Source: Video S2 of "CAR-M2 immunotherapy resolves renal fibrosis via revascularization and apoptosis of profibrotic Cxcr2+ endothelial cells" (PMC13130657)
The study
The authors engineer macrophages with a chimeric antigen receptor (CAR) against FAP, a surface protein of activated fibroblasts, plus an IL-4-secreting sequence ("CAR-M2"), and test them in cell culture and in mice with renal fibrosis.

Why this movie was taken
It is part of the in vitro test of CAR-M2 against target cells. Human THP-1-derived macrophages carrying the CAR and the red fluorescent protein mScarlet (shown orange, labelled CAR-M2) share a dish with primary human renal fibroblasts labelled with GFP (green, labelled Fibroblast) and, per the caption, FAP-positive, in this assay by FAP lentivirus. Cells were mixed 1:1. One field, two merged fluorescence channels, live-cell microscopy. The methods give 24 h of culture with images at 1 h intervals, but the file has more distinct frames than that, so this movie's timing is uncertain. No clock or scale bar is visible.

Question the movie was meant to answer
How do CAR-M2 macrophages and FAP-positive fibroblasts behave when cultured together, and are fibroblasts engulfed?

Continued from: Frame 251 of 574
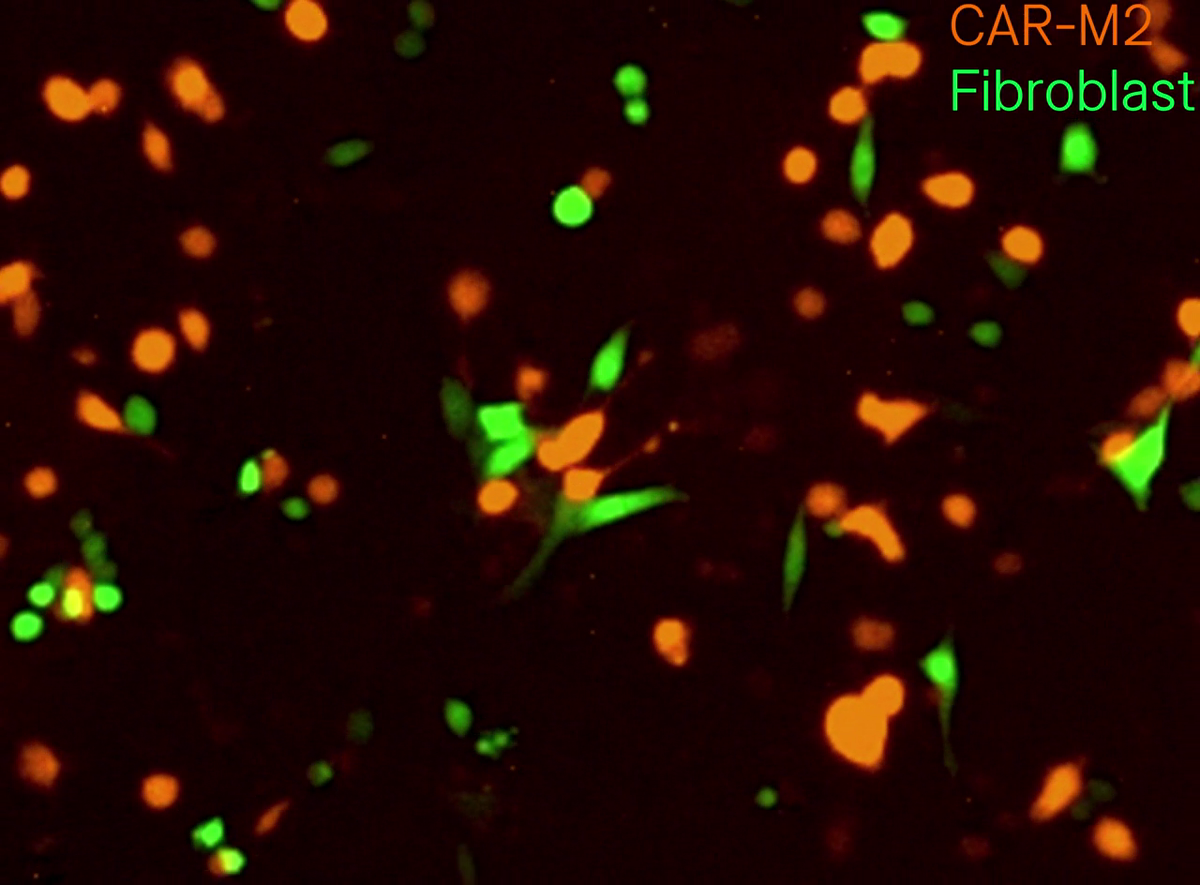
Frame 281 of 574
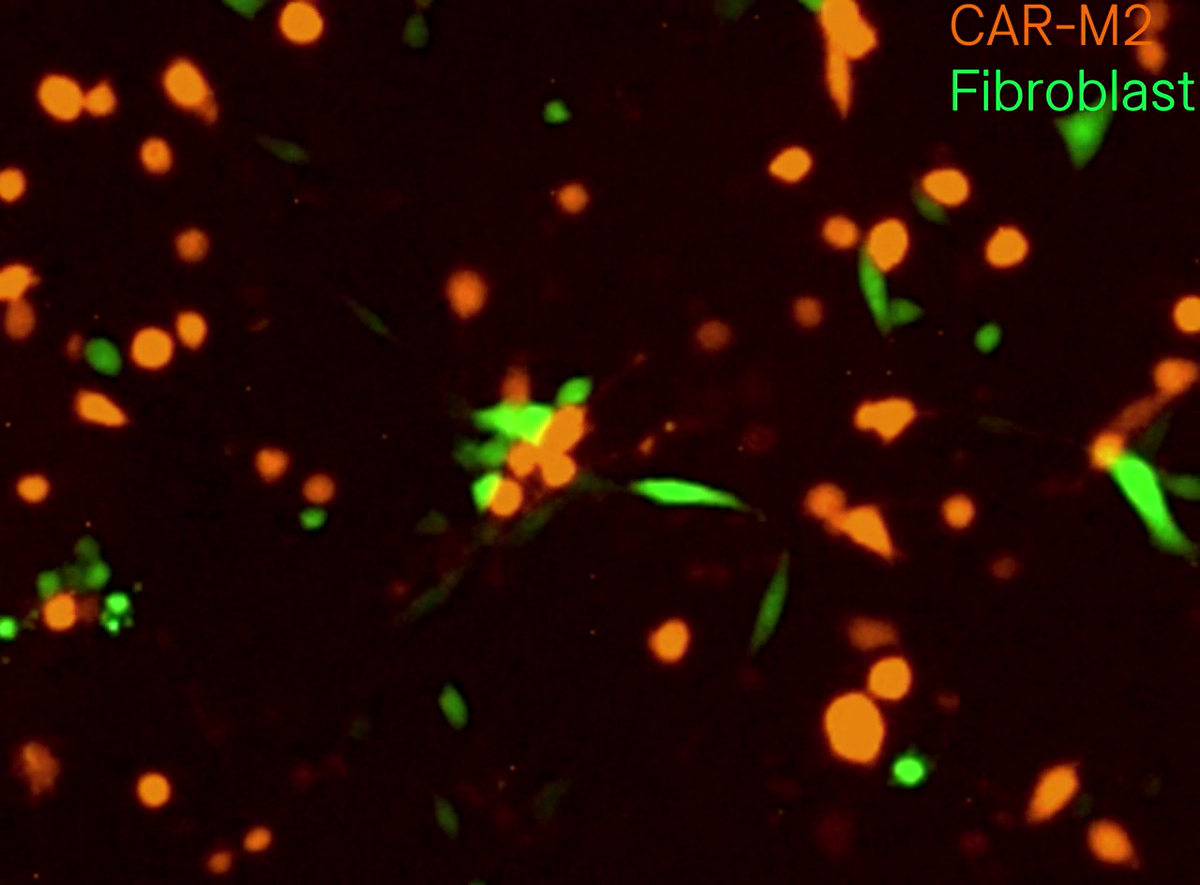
Fibroblast loss around macrophages continues, now with a modest sign of uptake. Left of the central cluster, a GFP piece held at a macrophage's rim passes within its outline, and the cell turns faintly mottled as the piece fades. The fibroblast beside it, still bright and mostly outside, then vanishes between images, leaving no GFP in the macrophage. Swallowing and digesting a fragment fits the first step, though the piece could lie above the cell; lysis or detachment fits the second better than whole-cell engulfment.

Above the central cluster, a bright round fibroblast touching a macrophage deforms and then vanishes abruptly. A pair at lower left disappears, one member overlapping mScarlet, again leaving no clear GFP behind. The left-cluster engulfment candidate weakens: its overlap ends within a few frames while bright bodies lie outside, although one fewer is visible. Two of those bodies later fragment. Untouched fibroblasts also die: a pair at the top breaks up, and a spindle near the giant macrophage retracts its tail and blebs, both consistent with apoptosis.

Centrally, macrophages bunch together and a fibroblast contracts and joins them, bright where it overlaps, while another crawls away intact. The giant macrophage and its small neighbour draw apart to a narrow contact, arguing against fusion.

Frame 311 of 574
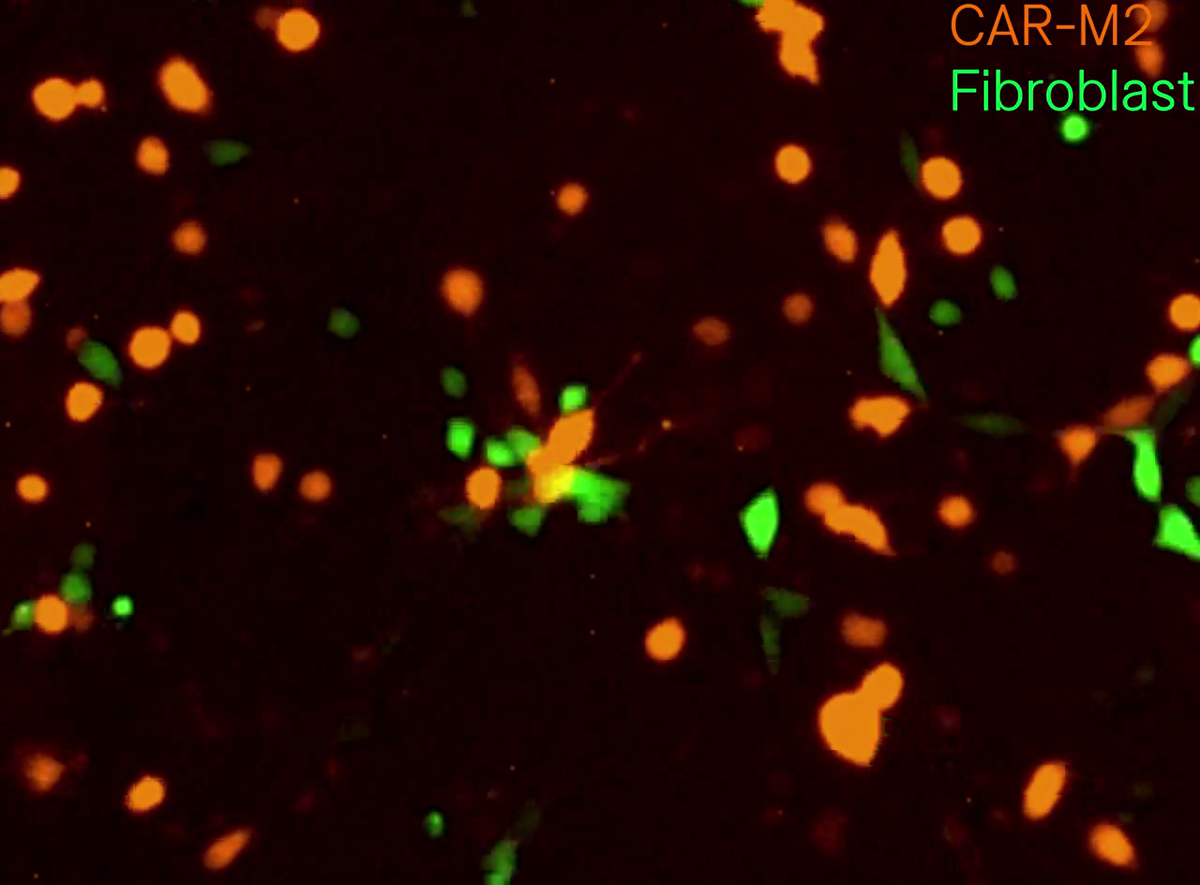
The central fibroblast passes across the macrophage knot rather than being eaten. Its GFP overlaps mScarlet strongly, then emerges as a bright, ruffled body on the opposite side, so stacking explains most of that overlap; a small retained bite cannot be excluded. Neighbouring fibroblasts retract and round up.

The best new uptake candidate is the blebbing fibroblast beside the giant macrophage. It splits into two bodies that reach the macrophage's edge, then both vanish. Clearing of an already dying cell (efferocytosis) would fit, but no GFP shows inside, so lysis or detachment remains possible. The giant and small macrophages touch again; repeated parting and rejoining favours pressing over fusion.

Division continues nearby: right of centre, an untouched spindle rounds into two bodies that respread as dim daughters. At the far right, a fibroblast gripped at its tip pulls free and becomes two bright bodies, probably dividing. Two small fibroblasts vanish, one untouched.

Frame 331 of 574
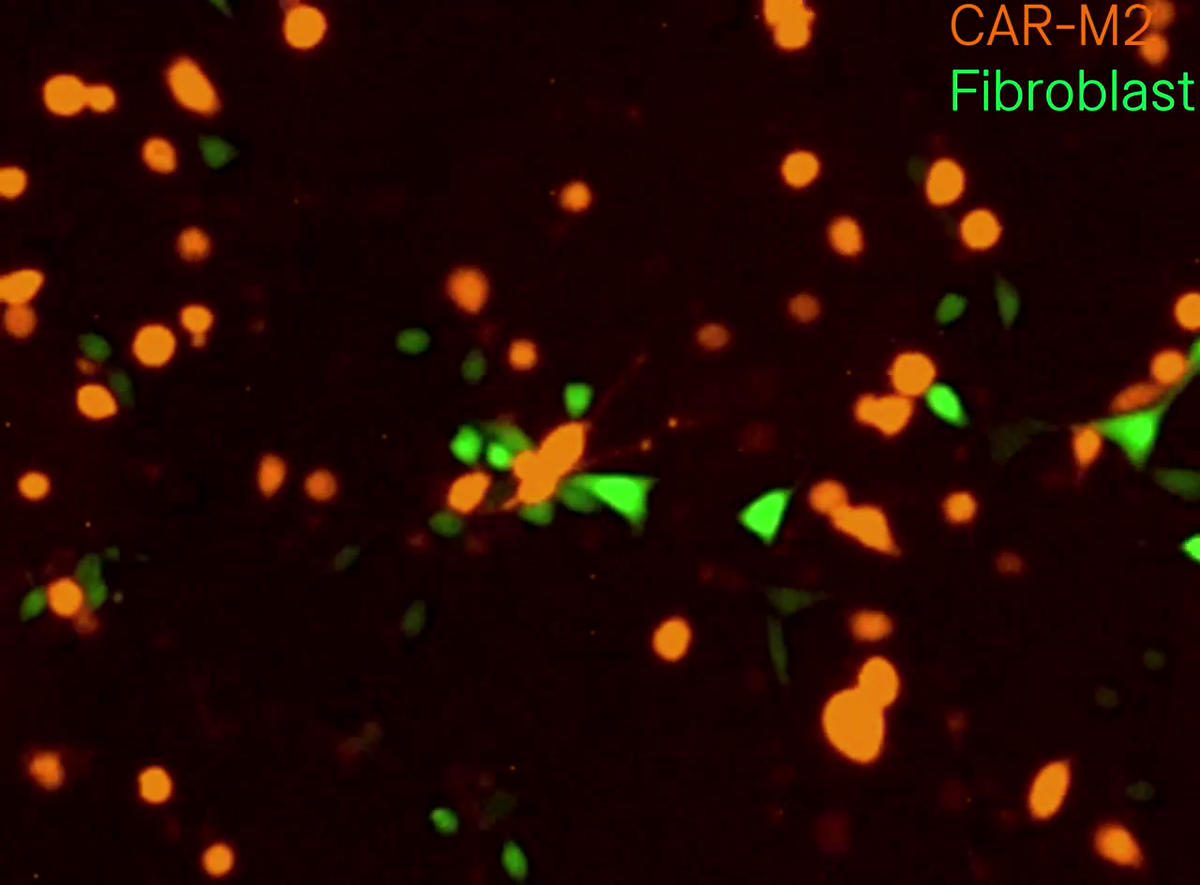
The central macrophages release their fibroblast intact: its GFP no longer overlaps their mScarlet, and it spreads into a broad triangle beside them. No GFP remains visible in the knot, so stacking explains the overlap and a retained bite looks less likely.

Right of centre, macrophage and fibroblast seem mechanically coupled. The spindle touching an elongated macrophage retracts into a bright oval while the macrophage rounds up and moves in against it. CAR-FAP adhesion could provide the tether, although ordinary adhesion or chemotaxis would look similar. The fibroblast is gripped but not enclosed.

Loss continues both with and without contact. A bright round fibroblast at upper right and another near the left cluster vanish abruptly untouched, probably by death or detachment. A dim fibroblast beside an upper-right macrophage shrinks almost to nothing, so uptake, lysis or slipping underneath all fit. At the far right, the upper presumed daughter respreads along macrophages, supporting division; at the upper left, a fibroblast becomes two bodies, probably dividing.

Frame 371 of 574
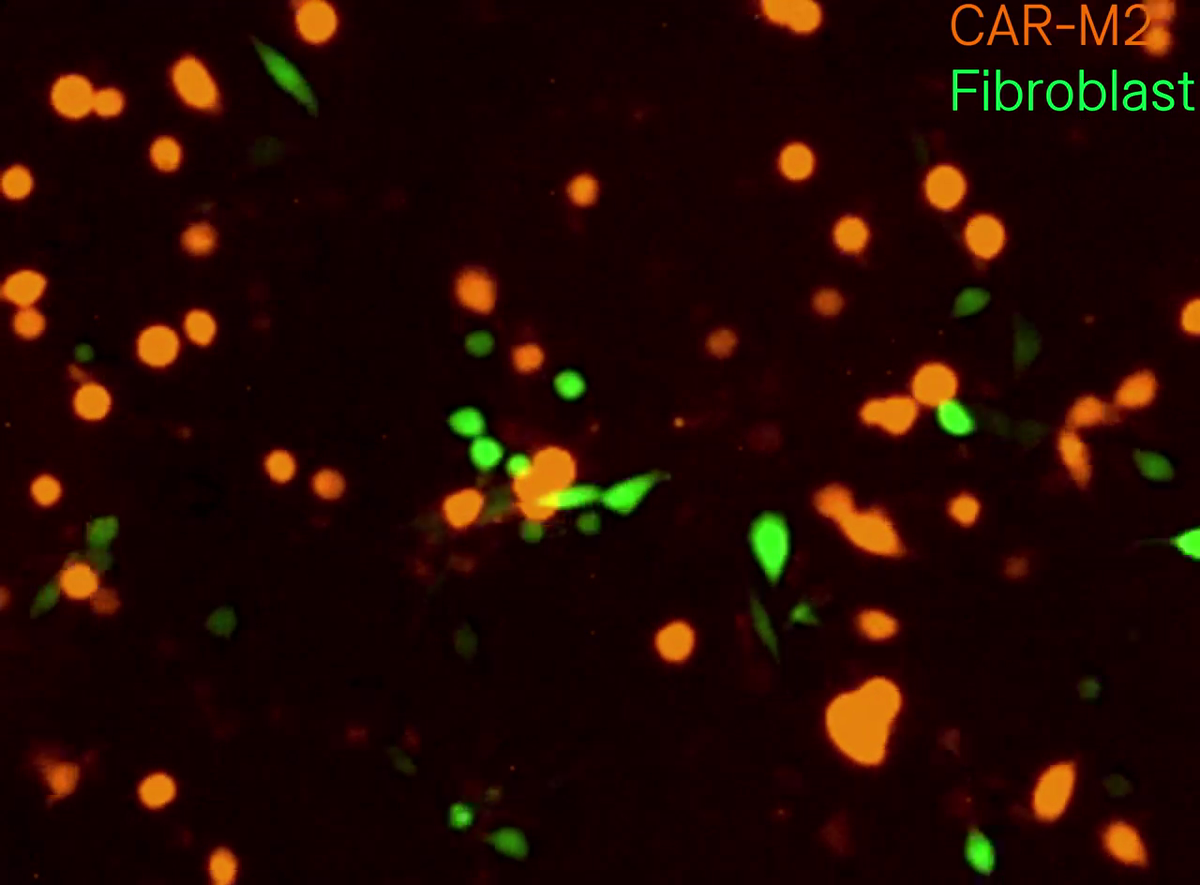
Contact with macrophages still ends in opposite ways. The central fibroblast released by the macrophage knot rounds from a broad triangle into two bright bodies that then elongate, probably by dividing. The nearer body now overlaps mScarlet, which is more likely renewed gripping or stacking than a bite, because its GFP stays bright.

At the far right, the presumed daughter lying along the macrophages contracts, trails a thin process and then vanishes abruptly. The macrophages link into a chain with no GFP visible inside, so detachment, lysis or leaving the field fits at least as well as uptake. A dim neighbour rounds up, separates into two and respreads faintly, supporting division.

Right of centre, the gripped oval fibroblast rounds against its macrophage and slightly overlaps it, but most of it stays outside. The neck between the giant macrophage and its small neighbour has just filled in, reopening fusion as a possibility, though close pressing remains equally plausible.

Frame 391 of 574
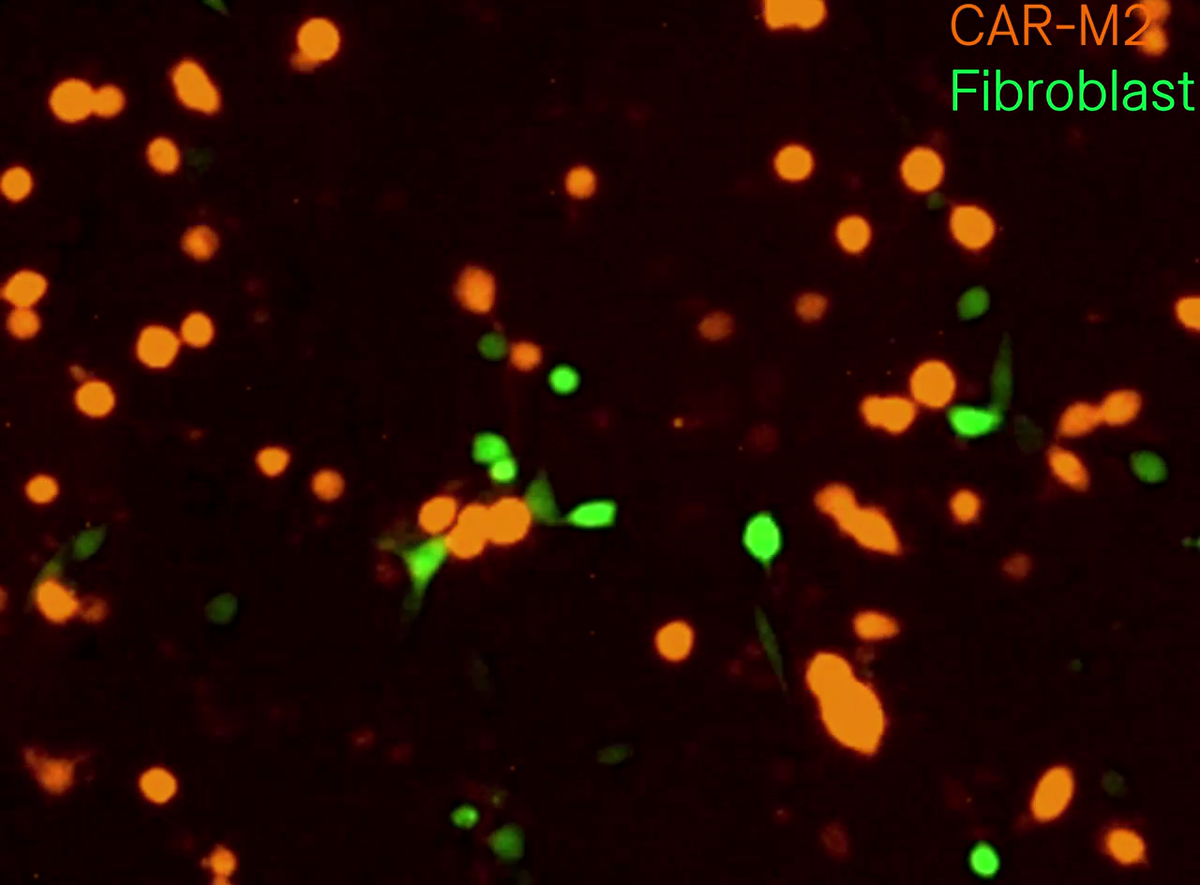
The nearer central daughter passes across the macrophage knot and escapes, so the overlap in the last note was stacking. Its bright GFP slides through the mScarlet and emerges on the opposite side as a spreading, branched cell, probably crawling under or over the macrophages by actin-driven protrusion. A small round fibroblast at the knot's edge also comes clear, still bright. The other daughter flares into a triangle, then contracts.

Two small dim fibroblasts just below the knot vanish between closely spaced frames, as does an untouched one right of centre. No GFP appears in the macrophages, so death with detachment is at least as likely as uptake. The spindle at upper left crawls out of view, and the bright far-right cell probably does too, so not every loss is killing.

Right of centre, the gripped fibroblast flattens and elongates beside its macrophage, plainly not engulfed. The giant macrophage's neighbour bulges out, then they lengthen together as one outline, leaving fusion unresolved.

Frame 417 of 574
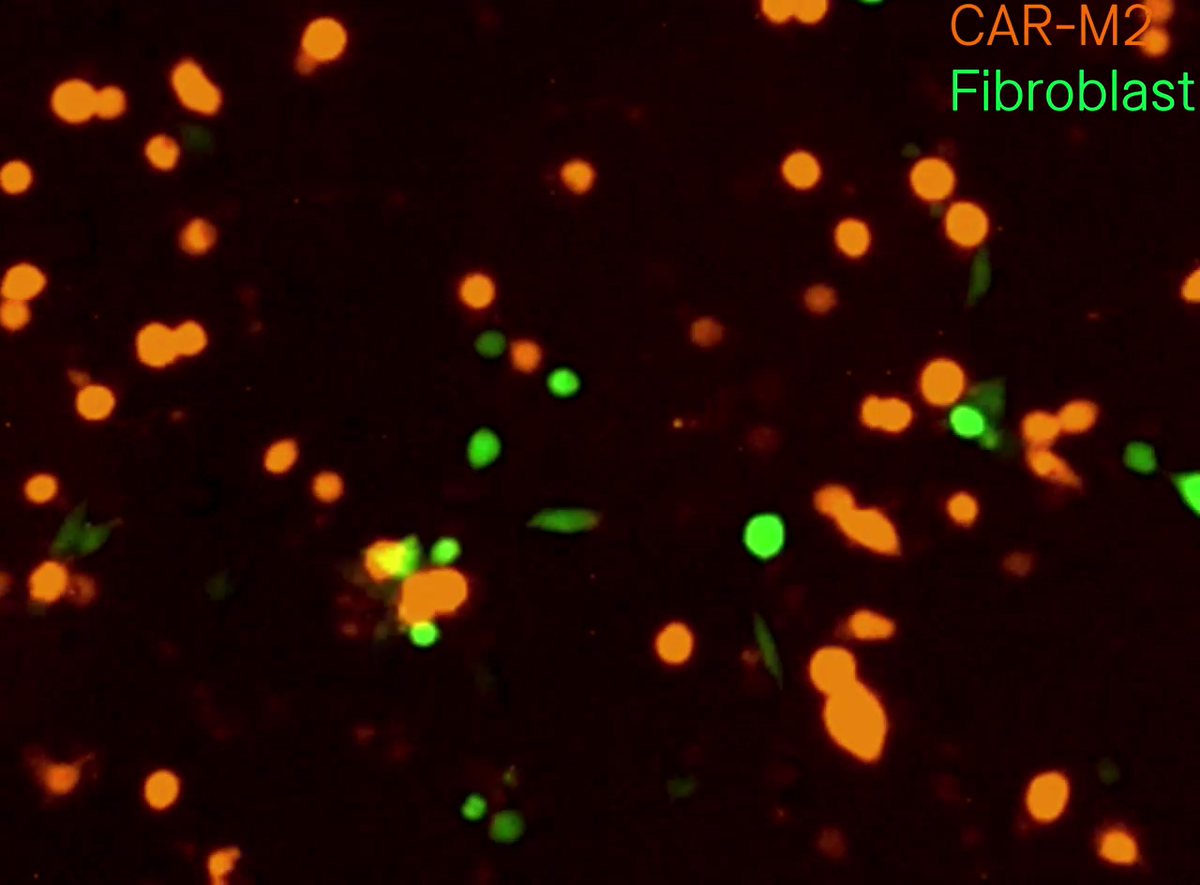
The central fibroblasts keep crawling through the macrophage knot rather than being consumed. The bright daughter beside the knot slides into it, its GFP crossing the mScarlet of one macrophage as a streak, then reaches the opposite side within a few frames. GFP now overlaps the left macrophage strongly, probably from this cell. That makes it a renewed uptake candidate, though earlier crossings favour stacking. The dim triangle, meanwhile, stretches into a spindle and moves off free.

The branched fibroblast on the far side retracts into a lumpy body, and a compact, bright one now sits under the knot. If this is the same cell, it could be dying, rounding for division or being pulled as the macrophages shift toward it.

Elsewhere, an isolated fibroblast withdraws its tail and becomes spherical untouched, while another near the bottom vanishes abruptly, also untouched. Right of centre, the gripped fibroblast rounds again but stays outside its macrophage. The giant macrophage's neighbour bulges back out at a neck, again favouring pressing over fusion.

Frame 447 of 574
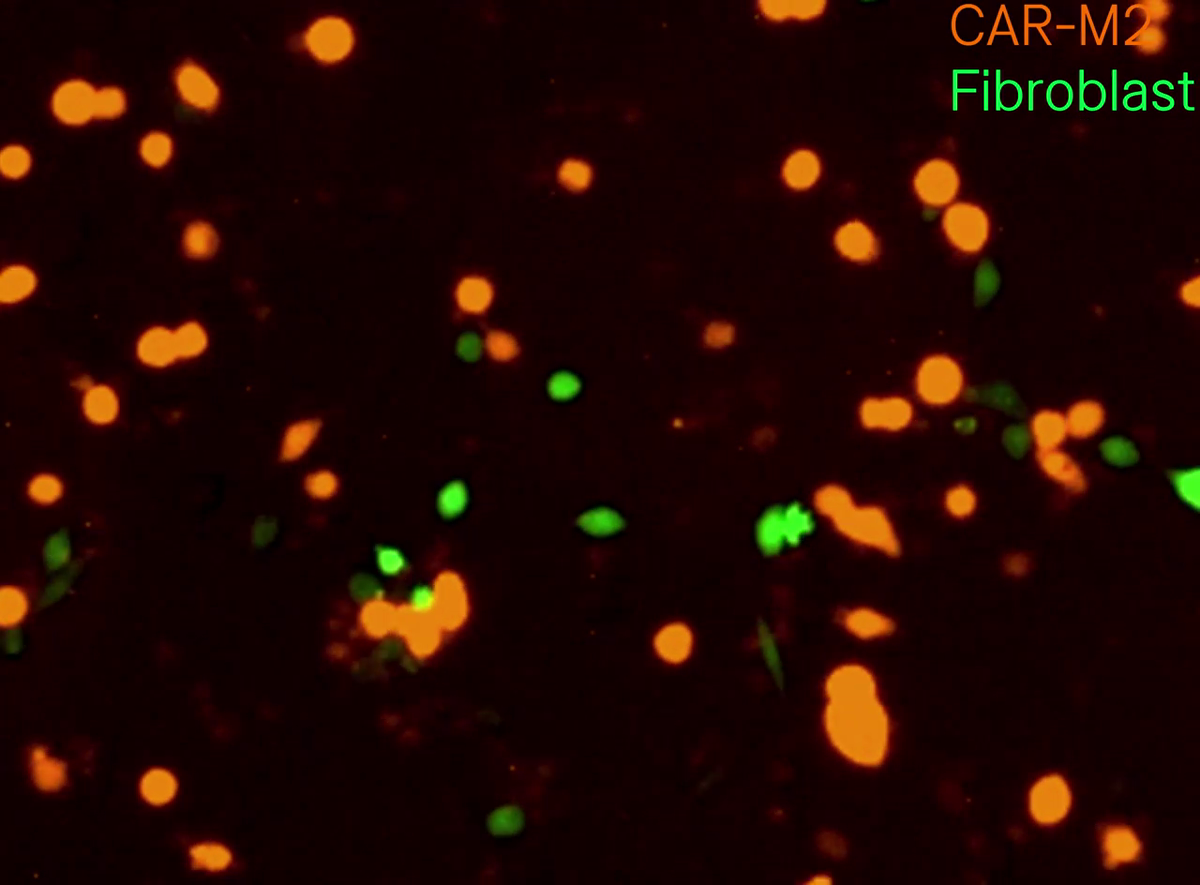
The strong GFP-mScarlet overlap at the central knot again resolves without visible engulfment. The fibroblast overlapping the left macrophage emerges as a lumpy, bright mass, and soon a compact bright cell sits beside that macrophage, so stacking again fits better than uptake. A second small fibroblast is covered as a macrophage shifts over it, then comes out bright between the cells. The one beneath the knot vanishes abruptly, so killing, detachment or uptake remains open.

The fibroblast that rounded untouched right of centre was probably preparing for mitosis: it pinches into two bodies that start to respread. The daughter nearer a macrophage then becomes jagged, through blebbing or ruffling.

The gripped fibroblast farther right draws slightly clear of its macrophage and then collapses between consecutive images, leaving small GFP remnants outside and none visible within. Delayed CAR-triggered killing could explain this, but so could apoptosis; it was not swallowed in one piece. Near the bottom, a small fibroblast disappears untouched. The giant macrophage's neighbour draws back in, leaving fusion unresolved.

